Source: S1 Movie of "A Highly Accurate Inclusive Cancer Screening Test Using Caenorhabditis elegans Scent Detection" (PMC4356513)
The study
The authors test how the nematode Caenorhabditis elegans behaves towards human cancer cell medium, tissue, serum and urine, compared with control samples, and which of its sensory neurons are involved.

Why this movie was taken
It is an example from the calcium imaging of AWC olfactory neurons. A worm expressing the ratiometric calcium indicator yellow cameleon YC3.60 in AWC (odr-1 promoter) is held still in a microfluidic channel with its nose in a flowing stream. The stream carries filtered urine, diluted to 1/10, from a patient with gastric cancer (Patient C); urine is present before time 0 and is removed at time 0. Single panel, 40x objective, 200 ms exposures. Colours code the YFP/CFP emission ratio: green is a low ratio, red a high ratio (higher intracellular calcium). The printed clock runs from about -10.2 s to +9.8 s. The frames carry no cell labels and no scale bar; the scale is not stated.

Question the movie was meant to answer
Does calcium in the AWC neurons change around the removal of the urine, and if so when and how?

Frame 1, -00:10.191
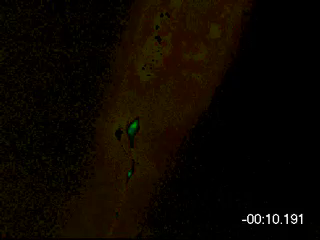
AWC is a left-right pair of olfactory neurons in the worm's head. Each cell body sends a dendrite to the nose, where a cilium meets the outside fluid, and an axon to the nerve ring, where it signals to interneurons that control turning. In other work, AWC behaves as an "odour-off" cell: odour binding to G-protein-coupled receptors is thought to lower cGMP, closing TAX-2/TAX-4 cation channels and keeping calcium low. Odour removal lets cGMP recover, the channels reopen and calcium rises, partly through voltage-gated channels. Cameleon reports this because calcium binding brings its CFP and YFP together, raising the emission ratio. The experiment asks whether AWC treats loss of the patient's urine as odour removal.

About 10 s before removal, with urine at the nose, the AWC soma is at low ratio, as is a short stretch of its process toward the narrowing head, probably the dendrite. Calcium is therefore low, consistent with suppression by urine, though a single frame cannot separate that from an unstimulated resting level. A dark patch beside the soma may be another odr-1-expressing cell, but its identity is unclear. The surrounding tissue's higher ratio is probably autofluorescence, not calcium.

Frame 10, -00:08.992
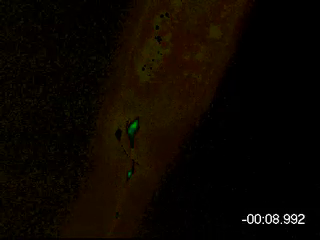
AWC calcium stays low and steady over this 1.2 s, with urine still at the nose. The soma and the short stretch of process toward the nose keep the same low ratio, with no spontaneous rise passing between them. This gives a quiet baseline against which a response to removal can be judged. It fits odour-bound receptors holding the cyclic-nucleotide-gated channels closed, but an unstimulated AWC could look equally quiet, so suppression by urine is still not shown.

The dark patch beside the soma now looks more like a neuron, because a thin line, only faint before, runs from it obliquely toward the AWC process. It could be the other AWC or an AWB neuron, since in other work the odr-1 promoter is active in both. The line is probably one of its neurites, and its clearer appearance more likely reflects slight changes in signal or focus than growth or a calcium change.

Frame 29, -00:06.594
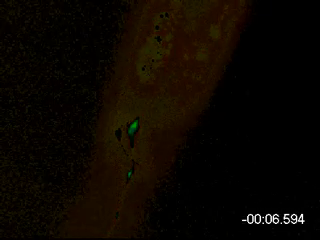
AWC calcium holds at its low baseline for another 2.4 s, still in urine. The soma and the stretch of process toward the nose keep the same low ratio throughout, with no brief transient in either. The quiet baseline now spans about 3.6 s. Calcium entry and removal are therefore probably in balance, with no sign that calcium is still falling or beginning to recover, at least within what this colour scale can resolve. If urine is closing the cyclic-nucleotide-gated channels, that effect has already settled. Only the response to removal can help separate this from ordinary rest.

The neighbouring dark patch and its oblique line stay in place. The line fades slightly without changing course, which supports a fixed neurite near the limit of detection rather than a growing one. The cell's calcium still cannot be read from so weak a signal.

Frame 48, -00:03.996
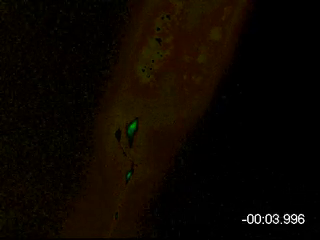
AWC calcium is still at its low baseline 4 s before urine removal. The soma and the stretch of process toward the nose show no sustained rise, so the quiet period now spans about 6.2 s. The slight differences in brightness are no larger than frame-to-frame flicker. AWC is therefore not firing early or drifting upward, which will make any rise after time 0 easier to attribute to the switch. The steadiness still cannot tell suppression by urine from ordinary rest.

The neighbouring cell's thin line is clearer again and can be followed almost to the AWC process, just behind its brighter stretch. Its return along the same course supports a fixed neurite. In C. elegans, amphid dendrites on each side run to the nose in a shared bundle, so this convergence may mean the neighbour is a same-side AWB. However, a contralateral AWC neurite at another depth could only appear to meet it.

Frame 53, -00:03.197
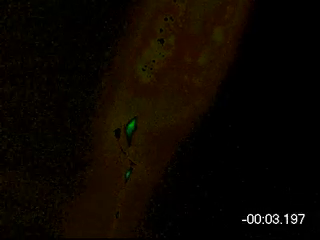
AWC calcium stays at its low baseline over this 0.8 s, with urine still at the nose. The soma and the brighter stretch of process keep the same low ratio, so the quiet period now spans about 7 s, with no sign of an early response. That is still compatible with either suppression by urine or ordinary rest.

The worm probably flexes slightly against the channel, because the tissue behind the neurons and the AWC soma shift by small amounts in opposite directions. The ratio in AWC does not follow this movement, so small body movements are unlikely to be mistaken for a calcium response here.

Beyond the brighter stretch, a faint line with one small dark spot continues toward the nose in both frames. This strengthens the reading of the process as a dendrite, although the neighbour's neurite may run in the same bundle.

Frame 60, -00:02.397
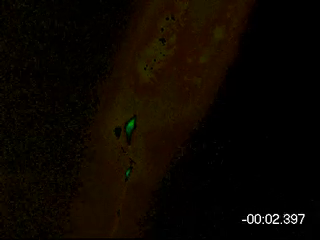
AWC calcium remains at its low baseline 2.4 s before removal, with urine still at the nose. The soma and the brighter stretch of process keep the same low ratio, extending the quiet period to about 7.8 s without a transient or a gradual climb. Entry and clearance of calcium are probably still balanced, whether through urine-driven channel closure or ordinary rest.

The soma and process shift slightly together, away from the nose, probably as the head moves a little in the channel. Their ratio again does not follow.

The thin line from the process toward the nose is now continuous past the small dark spot, which further supports a dendrite, perhaps bundled with others. Its ratio looks higher than the soma's, but it is too dim against autofluorescent tissue to indicate raised calcium there. The neighbour's neurite, by contrast, breaks into fragments along its old course, as expected for a fixed process near the detection limit.

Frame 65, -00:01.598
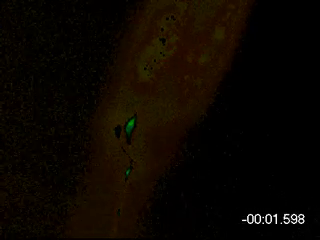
AWC calcium stays at its low baseline 1.6 s before removal, with urine still at the nose. The soma and the brighter stretch of process keep the same low ratio, so the quiet period reaches about 8.6 s. AWC shows no anticipatory rise, and the choice between suppression by urine and ordinary rest remains open until the switch.

The small spot farther toward the nose again shows a faint low ratio like the soma's, after fading to almost dark at 2.4 s before removal. Its low ratio has come and go in earlier frames too, so this is a weak signal varying around the limit of detection, not a calcium change. The spot is probably a slightly thicker part of a dendrite that carries enough cameleon to be read above the tissue. If it belongs to AWC, calcium is low there too, which supports the view that the thin line's apparently higher ratio came from autofluorescence.

The neighbour's neurite is again nearly continuous along its old course, as expected for a fixed process.

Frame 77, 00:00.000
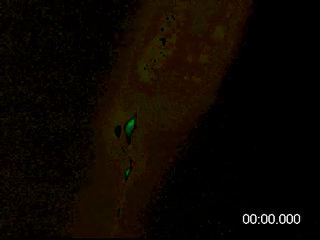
AWC reaches the moment of urine removal with its calcium still at baseline. The soma and the brighter stretch of process keep the same low ratio from 1.6 s before the switch up to time 0, so the whole pre-removal record, about 10.2 s, contains no visible transient or climb. Any clear rise from here would therefore begin at or after the switch.

The absence of an instant response is expected. Urine must first wash away from the cilium, then odour receptors must fall inactive and cGMP recover before cation channels reopen, and calcium must rise far enough in the soma for cameleon to report it. The exact fluid-exchange time at the nose is not visible here.

The brighter stretch looks slightly longer and the neighbour's neurite slightly fainter, but neither changes ratio, so small focus or position changes are more likely than signalling. Suppression by urine and ordinary rest remain indistinguishable.

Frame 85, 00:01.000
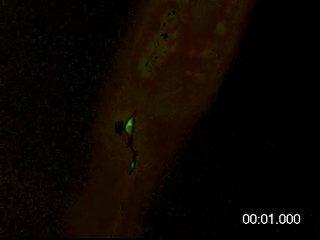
AWC calcium begins to rise within the first second after urine removal. The soma holds its baseline through about 0.4 s, shows at most a slight lift at 0.6 s, then moves to a clearly higher ratio by 0.8 s and higher still at 1.0 s. This timing fits an odour-off response: in other work AWC calcium starts to rise within about 1 s of odour removal (PMC3426523). The delay probably covers fluid exchange and cGMP recovery before TAX-2/TAX-4 channels reopen, with voltage-gated entry perhaps adding calcium in the soma. The brighter stretch of process begins to rise too, but less, so the change is clearest in the soma.

The head flexes over the same steps, starting at about 0.6 s, and brings that stretch roughly 15% closer to a soma that hardly moves. The neighbour's dark patch looks larger by 1.0 s, so depth or focus has probably changed as well. Earlier, smaller shifts left the ratio alone, and a ratio should cancel most brightness changes, but a motion contribution remains possible until the rise proves sustained.

A continuous thin line now links the AWC soma to the brighter stretch, as expected if that stretch is AWC's own process.

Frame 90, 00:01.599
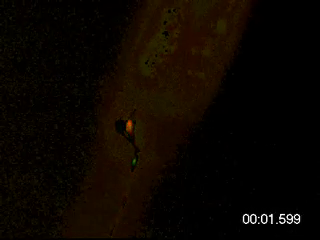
AWC is now in a strong calcium rise. The soma climbs at every step from 1.0 to 1.6 s, passing halfway along its colour change at about 1.2 s, and by 1.6 s almost the whole cell body is at a high ratio. Such a fast rise would fit TAX-2/TAX-4 channels reopening as cGMP recovers, with depolarisation then recruiting voltage-gated calcium channels, though the movie cannot separate these sources.

The soma itself hardly moves while its ratio climbs, so motion is now an unlikely main cause. The timing therefore favours an odour-off response, although a reaction to the change of flow is not excluded. In other work AWC also depolarises when urine from breast-cancer patients is removed (PMC8385061).

The brighter stretch toward the nose is rising too, reaching an intermediate ratio at its centre by 1.6 s, roughly 0.3 s behind the soma. The small spot farther toward the nose loses its low ratio over these steps, which could mean calcium is also rising along the dendrite, but it is dim and mixes with tissue signal. Two lines, one from the soma and one from the dark neighbour, converge behind the brighter stretch. That stretch may therefore carry signal from both cells, even though its rise alongside the soma suggests AWC.

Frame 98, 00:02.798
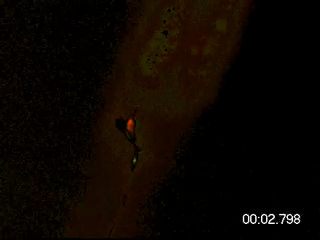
AWC calcium keeps climbing, but much more slowly than in the steep phase before 1.6 s. The soma moves in small steps to a higher and more uniform ratio and is nearly level from about 2.4 to 2.8 s, with no sign of recovery, so this is a sustained response rather than a brief spike. Calcium entry still matches or exceeds clearance, but the gap is narrowing, probably as pumps and buffering catch up or voltage-gated channels begin to inactivate. The flattening could also partly reflect the top of the colour scale or cameleon nearing saturation.

The brighter stretch toward the nose goes on rising to its own, lower maximum at about 2.6 to 2.8 s: its centre reaches an intermediate ratio while its edges stay low. A rise that runs slightly behind the soma's and levels off at the same time strengthens its link to AWC, though another responding odr-1 cell is not excluded. It could be dendrite, or axon where the nerve ring crosses, with less calcium entry than the soma.

The dark neighbour remains too dim to read. Its patch stays enlarged after the head flexed, which more likely reflects position or depth than signalling.

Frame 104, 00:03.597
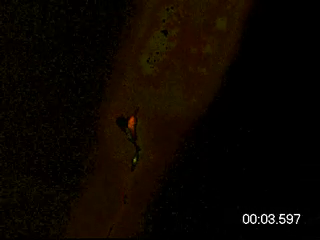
AWC calcium has passed through a plateau and probably makes its first slip downward at 3.6 s. The soma holds a steady high ratio from 2.8 through 3.4 s, then reads slightly lower at 3.6 s, a step larger than the wobble within the plateau. Calcium entry and clearance were probably near balance at this raised level, with clearance perhaps just beginning to win. Cameleon saturation or the colour scale could hide slow changes near the top.

The high ratio now extends further into the soma's tapering, noseward end, which looked lower at 2.8 s. Calcium may be spreading or entering there, but the soma is also drifting away from the nose, so a change in focus or overlap with the neighbour's neurite could contribute.

The brighter stretch toward the nose stays intermediate at its centre and low at its edges. Its response has levelled off well below the soma's, so its identity remains uncertain. The dark neighbour still shows no readable response.

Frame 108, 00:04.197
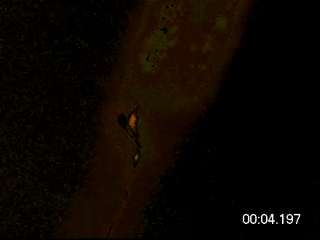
AWC calcium is now falling slowly from its plateau. The soma's ratio slips slightly but at every step from 3.6 to 4.2 s, across most of the cell body, though it stays far above the pre-removal baseline. Clearance by calcium pumps and exchangers now probably edges ahead of entry, perhaps as voltage-gated channels inactivate or cGMP signalling adapts. A fall also argues against an indicator fixed at saturation.

The brighter stretch toward the nose does not yet follow: its centre holds the intermediate ratio it reached by 2.8 s, although it looks a little dimmer as the head draws slightly back from the nose. Its calcium may be cleared more slowly, or entry there may last longer than in the soma. The dim spot farther toward the nose also keeps its raised ratio.

The soma's tapering end keeps a high ratio but is dimmer, so it cannot show whether calcium recovers there. The dark neighbour still has no readable response.

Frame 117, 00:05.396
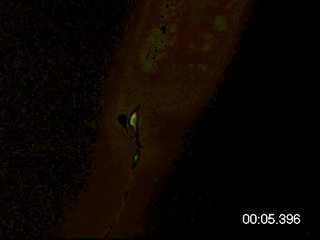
AWC calcium is now clearly falling. The soma's ratio drops distinctly between 4.2 and 4.8 s, hovers near 5.0 s, then falls further to an intermediate level by 5.4 s, still well above baseline. Clearance now outpaces entry, although urine remains absent. The response is therefore limiting itself, probably through inactivating voltage-gated channels or adapting cGMP signalling, with pumps and exchangers removing the calcium. In a model of AWC, calcium feeds back on cGMP synthesis to make the rise transient (PMC3426523).

The soma's rim reads lower than most of its interior. Extrusion at the plasma membrane could contribute, but weaker signal and focus at the edge could produce the same pattern. The tapering noseward end stays at a high ratio but is too dim to show whether its calcium recovers later.

The brighter stretch toward the nose holds its intermediate ratio until about 5.2 s and only begins to fall at 5.4 s, well after the soma. Rising and falling with a lag still links it to AWC, but shows that it does not simply copy the soma. The dim spot farther toward the nose loses its high ratio by about 4.8 s, though its signal is weak. The dark neighbour still shows no readable response.

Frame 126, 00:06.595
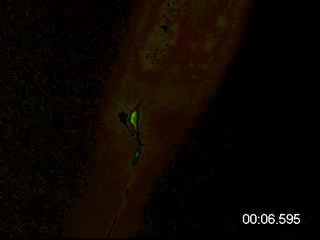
AWC calcium continues back toward its pre-removal level, but is only part of the way there. The soma's ratio falls at nearly every step, fastest after about 6.0 s, and by 6.6 s roughly two thirds of its colour change has been undone. Pumps and exchangers are probably clearing calcium faster than the remaining channels admit it. Most of the recovery happens without the urine returning, so a large fall in calcium does not need urine at the nose. The rise after removal still fits an odour-off response.

The soma's tapering noseward end, too dim to interpret at 5.4 s, also loses most of its high ratio, leaving a small raised patch near the base. This suggests that calcium there recovers slightly after the main cell body, although overlap with the neighbour's neurite could contribute.

The brighter stretch toward the nose makes its main fall here, mostly between 5.4 and 6.0 s, then levels off somewhat above its own baseline. It thus follows the soma down with a delay of about half a second. The dark neighbour still shows no readable response.

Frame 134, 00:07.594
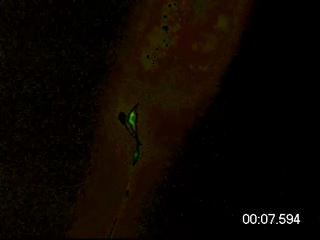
AWC calcium recovery has slowed while the soma still reads above its pre-removal level. The soma's ratio drifts down only slightly from 6.6 to 7.6 s, and the raised ratio fills much of the cell body, not just a streak. About 70% of the colour change has been undone. A slow tail is expected as calcium nears rest: pumps and exchangers have less excess to remove, while buffers, perhaps including cameleon itself, release calcium gradually. A steady inflow through cGMP-gated channels that are no longer closed by urine could also hold it up.

The small raised patch in the soma's tapering noseward end has now largely gone, so that region reads like the rest of the cell. This supports a slightly later recovery there, although the soma also looks narrower and shifts a little, so focus could contribute.

The brighter stretch toward the nose falls a little further, with no second rise. The dark neighbour and its neurite keep their course and still show no readable response.

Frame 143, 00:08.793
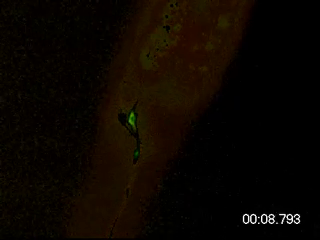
AWC calcium has settled at a new steady level, lower than the peak but above the level seen in urine. From 7.6 to 8.8 s the soma's ratio wobbles slightly without trend, with no second rise. Entry and clearance are therefore probably balanced again. With urine still absent, the response is a self-limiting rise that began within the first second, peaked at about 2.4 to 3.4 s and recovered by about 70% in colour by 7 to 8 s.

The residue has several possible causes. It may be a slow tail, since in other work AWC takes about 40 s to return to baseline after odour removal (PMC3426523). It may instead be AWC's urine-free resting level, which would mean that urine had been holding calcium down. A lasting change in head position or focus could also contribute. Bleaching alone is less likely, because the ratio was flat for 10 s before removal.

The brighter stretch toward the nose is also low but probably slightly above where it began, and it looks shorter and dimmer, probably through focus. The dark neighbour still shows no readable response.

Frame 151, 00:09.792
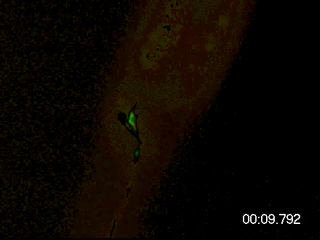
AWC calcium holds its new steady level through the end of the recording, with no second rise. The soma's ratio is flat from 8.8 to 9.8 s, well below the peak but still above the level it kept in urine. A small warmer fleck near the soma's noseward end appears only as the grain coarsens across the whole field, so it is not evidence of renewed calcium entry. Entry and clearance are probably balanced again in the urine-free stream, or calcium is falling too slowly to see in a second.

The complete record therefore shows one self-limiting rise after removal, followed by incomplete recovery, which fits AWC's odour-off behaviour. The higher final level would fit release from suppression by urine, but an unfinished decay or the changed head position could leave the same residue. Without a buffer-to-buffer switch in this movie, a contribution from the flow change itself remains possible. Nor can one worm show whether the response is specific to cancer urine.

The brighter stretch of process toward the nose ends near its own low ratio. The dark neighbour's neurite and AWC's own process again converge before it, so its ownership remains unsettled.

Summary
AWC is an olfactory neuron that, in other work, is quiet in odour and active when odour is lost: receptor signalling lowers cGMP and closes TAX-2/TAX-4 channels, and odour removal reopens them. Cameleon reports the resulting calcium as its YFP/CFP ratio.

With urine present, the soma held a low, steady ratio from -10.2 s to 0. After removal, calcium began rising at about 0.6-0.8 s, climbed steeply to 1.6 s and was on a plateau from about 2.4 to 3.4 s. It started falling at about 3.6 s, was intermediate by 5.4 s and levelled off from about 7 s to 9.8 s. At that level roughly 70% of the colour change was undone, so the soma did not return to its level in urine. A brighter stretch of process toward the nose rose about 0.3 s behind the soma and less, held its maximum to about 5.2 s, and fell mostly between 5.4 and 6.0 s.

Reopened cGMP-gated channels, probably helped by voltage-gated ones, would explain the rise. Pumps and exchangers clearing calcium as entry adapts would explain the fall. The movie does not show these mechanisms directly.

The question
Yes: AWC calcium changes after urine removal. It is flat through time 0, begins a clear rise at 0.8 s, is high at 1.6 s, peaks at about 2.4-3.4 s, is clearly falling by 5.4 s, and settles from about 7 s above its starting level. The frames at -3.197, 1.599, 2.798, 5.396 and 9.792 s show this sequence.

The movie answers when and how clearly for this soma, within the limits of a colour-coded ratio whose scale may not be linear. It answers only partly whether urine loss is the cause, because there is no buffer-to-buffer switch and the head moved. It cannot prove suppression by urine, cancer specificity, or whether other worms respond similarly. In other work, using breast-cancer urine, AWC was inhibited on addition, activated on removal and often silent with control urine (PMC8385061).

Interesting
1. The soma and the process toward the nose differ: the process rises slightly later and less, and starts to fall more than a second after the soma. Calcium entry and clearance may differ between compartments, or the process may include another odr-1 cell. The difference is fairly clear, its cause uncertain. Single-cell labelling with faster volumetric imaging would test this.

2. Calcium falls while urine stays absent, so the response limits itself, but it settles above its level in urine. The residue could be a slow tail (other work gives about 40 s to baseline, PMC3426523), a resting level that urine had been suppressing, or changed head position. Confidence in the incomplete recovery is fairly high, in its cause low. A longer recording, with a switch from buffer into urine, would separate the first two.

3. The head flexes as calcium begins to rise, from about 0.6 s. By 1.6 s the brighter stretch is about a quarter closer to the soma, and it stays close through 9.8 s. Because movement and calcium start together, it could be an attempted withdrawal, a flow disturbance or coincidence. Confidence in the movement is high, in a link low. Repeated switches with buffer controls, and AWC-ablated or paralysed worms, would test it.

